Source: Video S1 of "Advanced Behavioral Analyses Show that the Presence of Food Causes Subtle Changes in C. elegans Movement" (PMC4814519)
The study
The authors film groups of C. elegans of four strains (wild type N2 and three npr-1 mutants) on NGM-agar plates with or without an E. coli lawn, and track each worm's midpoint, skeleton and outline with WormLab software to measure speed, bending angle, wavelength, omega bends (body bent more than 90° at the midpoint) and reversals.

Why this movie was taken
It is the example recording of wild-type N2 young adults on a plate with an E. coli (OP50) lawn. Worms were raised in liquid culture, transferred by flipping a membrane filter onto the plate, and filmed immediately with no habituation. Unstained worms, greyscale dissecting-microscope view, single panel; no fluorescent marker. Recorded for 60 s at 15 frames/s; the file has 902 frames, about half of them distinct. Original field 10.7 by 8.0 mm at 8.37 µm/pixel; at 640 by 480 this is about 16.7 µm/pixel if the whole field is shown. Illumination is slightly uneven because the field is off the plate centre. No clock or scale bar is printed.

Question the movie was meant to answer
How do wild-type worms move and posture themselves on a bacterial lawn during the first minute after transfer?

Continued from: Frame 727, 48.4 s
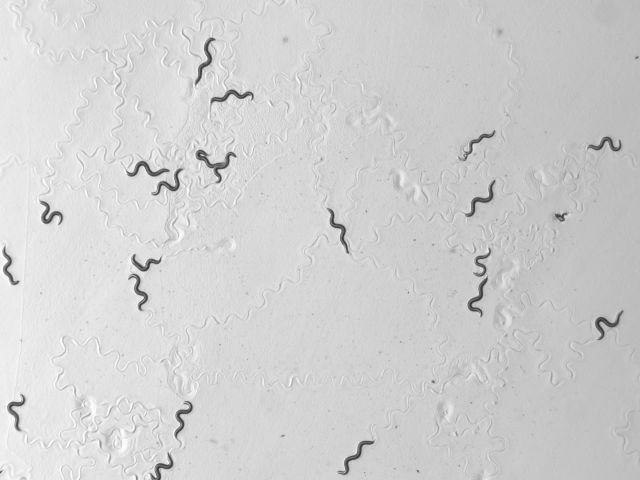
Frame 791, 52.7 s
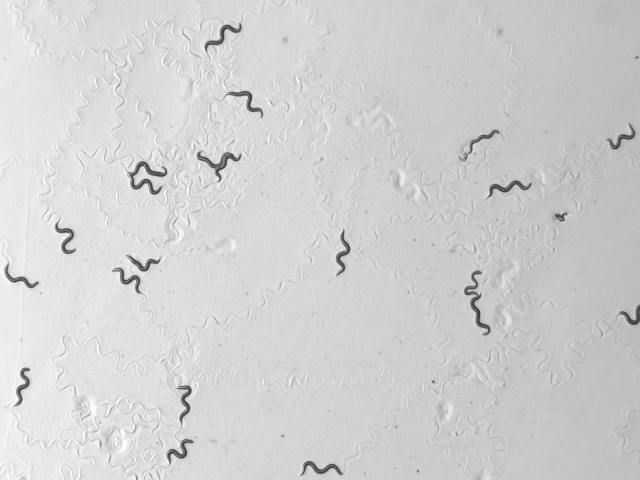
Touch gives mixed responses here: one worm backs up, others are only redirected. At upper left, one worm's hooked head meets the flank of a neighbour crawling leftward at about 50.3 s. From about 50.6 to 51.9 s it slides back roughly 0.15 mm along its own groove, then swings its head up the other way. This is a short reversal followed by a turn, probably touch-evoked and AVA-driven. The neighbour keeps crawling and crosses its tail end by 52.7 s.

The tightly waved worm, head to head with the slow worm at 48.4 s, neither backs away nor crawls over it: its front swings leftward from about 49 s and the body follows, slowing to about 0.06 mm/s net. Head withdrawal through nose-touch neurons is possible, but spontaneous steering would look the same. The slow worm uncurls its near end while its other end stays put, so contact has not roused it into travel. At right, the follower reaches the leader's tail and hooks its front there as both move down.

The separated topmost pair keep crawling forward on their headings. The worm at right centre turns from upward to rightward at about 0.12 mm/s, and the central runner holds about 0.14 mm/s.

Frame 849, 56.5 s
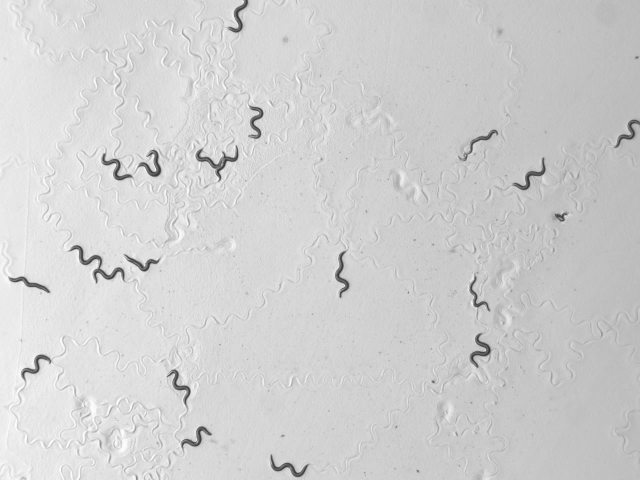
Worms leave contacts by outpacing or turning away from each other, still mainly in forward crawling. The upper-left pair parts by about 55.9 s: one crawls on leftward at about 0.14 mm/s, while the other, which had backed up, curls its front round into a hook with little net progress, extending its reorientation. In the right-hand file, the leader heads down at about 0.16 mm/s and the slower follower drops behind rather than keeping pace. The topmost worms also keep diverging. Sustained mutual following is not seen.

The tangled pair beside the textured film persists, and it shows a reversal. From about 54.2 to 56 s one member slides back about 0.2 mm: its rear lengthens out at one side while its front withdraws along its neighbour. The pair's prolonged contact could have evoked this, or it may be spontaneous.

The tightly waved worm recovers to about 0.09 mm/s after turning away from the slow worm, which stays put. By 56.5 s it meets a descending worm; its front curls down, possibly a touch-evoked head withdrawal or just the next bend. Their response is unresolved.

The far-left worm becomes nearly straight while creeping at about 0.05 mm/s, so its bends are shallow and give little thrust.

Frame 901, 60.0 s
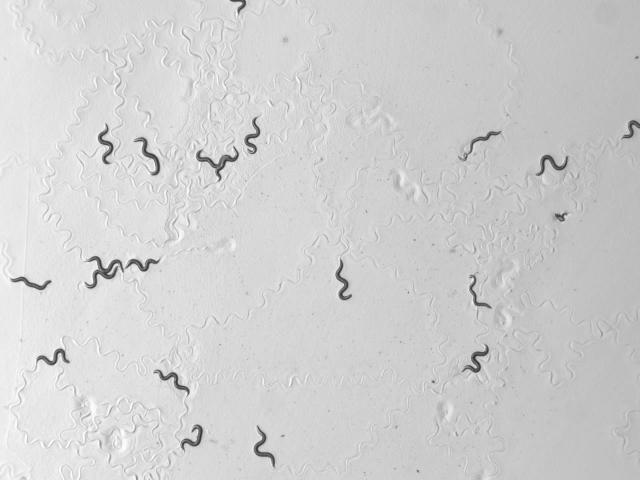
The last head-on contact affects the two worms differently. The descending worm drives forward across the tightly waved worm and by 60 s reaches the near end of the slow worm, which barely shifts. The tightly waved worm's front first swings down and left, but from about 59.2 s it backs up roughly 0.1 mm, its head leaving the groove it had just cut. Touch may have triggered this AVA-type reversal, though about 2.5 s after first contact. A worm at lower left also backs up almost 0.1 mm at about 57 to 58 s, then hooks its head to the opposite side; no neighbour touches it, so that reversal may be spontaneous.

Travelling worms still steer forward. One upper-left worm turns from leftward to upward at about 0.12 mm/s, its hooked neighbour unfolds, and the central runner, now at lower centre, swings its front upward at about 0.15 mm/s. The right-hand leader slows to about 0.05 mm/s while curving left, so speed changes within one animal. A worm above the tangle crawls head first down toward it, while the tangle itself hardly changes shape.

Over the minute, these N2 worms mostly crawl forward in S-waves, with varied speeds, few and short reversals and mostly transient contacts. Food's effect still needs an off-food comparison.

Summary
Motor neurons alternately contract dorsal and ventral muscle to send bends from head to tail, and the agar groove turns them into thrust. The worms already crawled in S-waves at 0 s, despite recent liquid culture. The initial tangle separated by 8.4 s, and crawling dispersed most contacts while creating others. Head bends passed tailward produced most steering, including an omega-like hairpin at about 4–11 s, a sharp reorientation at 9.5–11.7 s and three deep U-bends opening by 14.1 s, all without a clear reversal first. Travelling worms made roughly 0.1–0.2 mm/s, while one slow worm nearly stopped translating by about 16 s yet kept flexing. Reversals were few: two short ones at about 18.6–20 s, a sustained backward run at about 30–35 s that led into an Ω-shaped loop, one off a compact form at 32–33 s, and short ones near 51, 55, 57 and 59 s. Touch had mixed effects: two worms crossed head-on at 23.5–28 s without backing, one was stalled and redirected at 33–41 s, and others backed up during or soon after contact. By 60 s grooves crossed much of the field and a few contacts remained.

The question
Most N2 worms on the lawn crawl forward with about one to two body waves, but speed and bend depth vary between animals and within one animal. The 0, 11.7, 24.5, 41.1 and 60 s frames show postures and accumulating tracks. Intervals around 4–14 s show deep forward turns; 18.7–21.3, 30–37 and 50–60 s show the reversals. Isolated worms moved backward in only about 2% of tracked time (median speed along the body about 0.14 mm/s). In the companion recording without a lawn the same estimate gave about 7%, roughly three times as many reversals per worm-minute and a slower median of about 0.11 mm/s, with tight coils after some reversals and no visible grooves. This suggests that the lawn favours sustained forward crawling in this first minute, but it is one plate each, and overlapped or coiled worms are left out. Speeds assume the full field is shown. Omega counts and midpoint angles need full tracking, and npr-1 effects need the other strains.

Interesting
1. A coiled form opens out. The looped form at upper right flexes its free end early, opens its loop by 41.1 s and is extended by 60 s while one end stays put. It may be a live worm recovering from transfer, or stuck or injured. I am confident it opens, unsure why. Longer filming, gentle touch and gentler transfer would help.

2. One worm loses travel but keeps bending its front. It creeps at first, then stays nearly in place through 60 s, barring a brief backward slip; a second, bent animal near the textured film also moves only about 0.02–0.03 mm/s when free. This could be dwelling, weak wave propagation or poor traction. The arrest is clear, its cause is not. Pumping measurements with calcium imaging of AVB and B-type neurons could separate these.

3. Touch does not give one fixed response. Some worms slide through head-on contact, some turn aside, and a few reverse, one only after about 2.5 s of nose contact. Forward drive may often outweigh weak touch, and some reversals may be spontaneous. My confidence is moderate. Controlled nose touch, ASH or AVA imaging and head-identified tracking would test it.

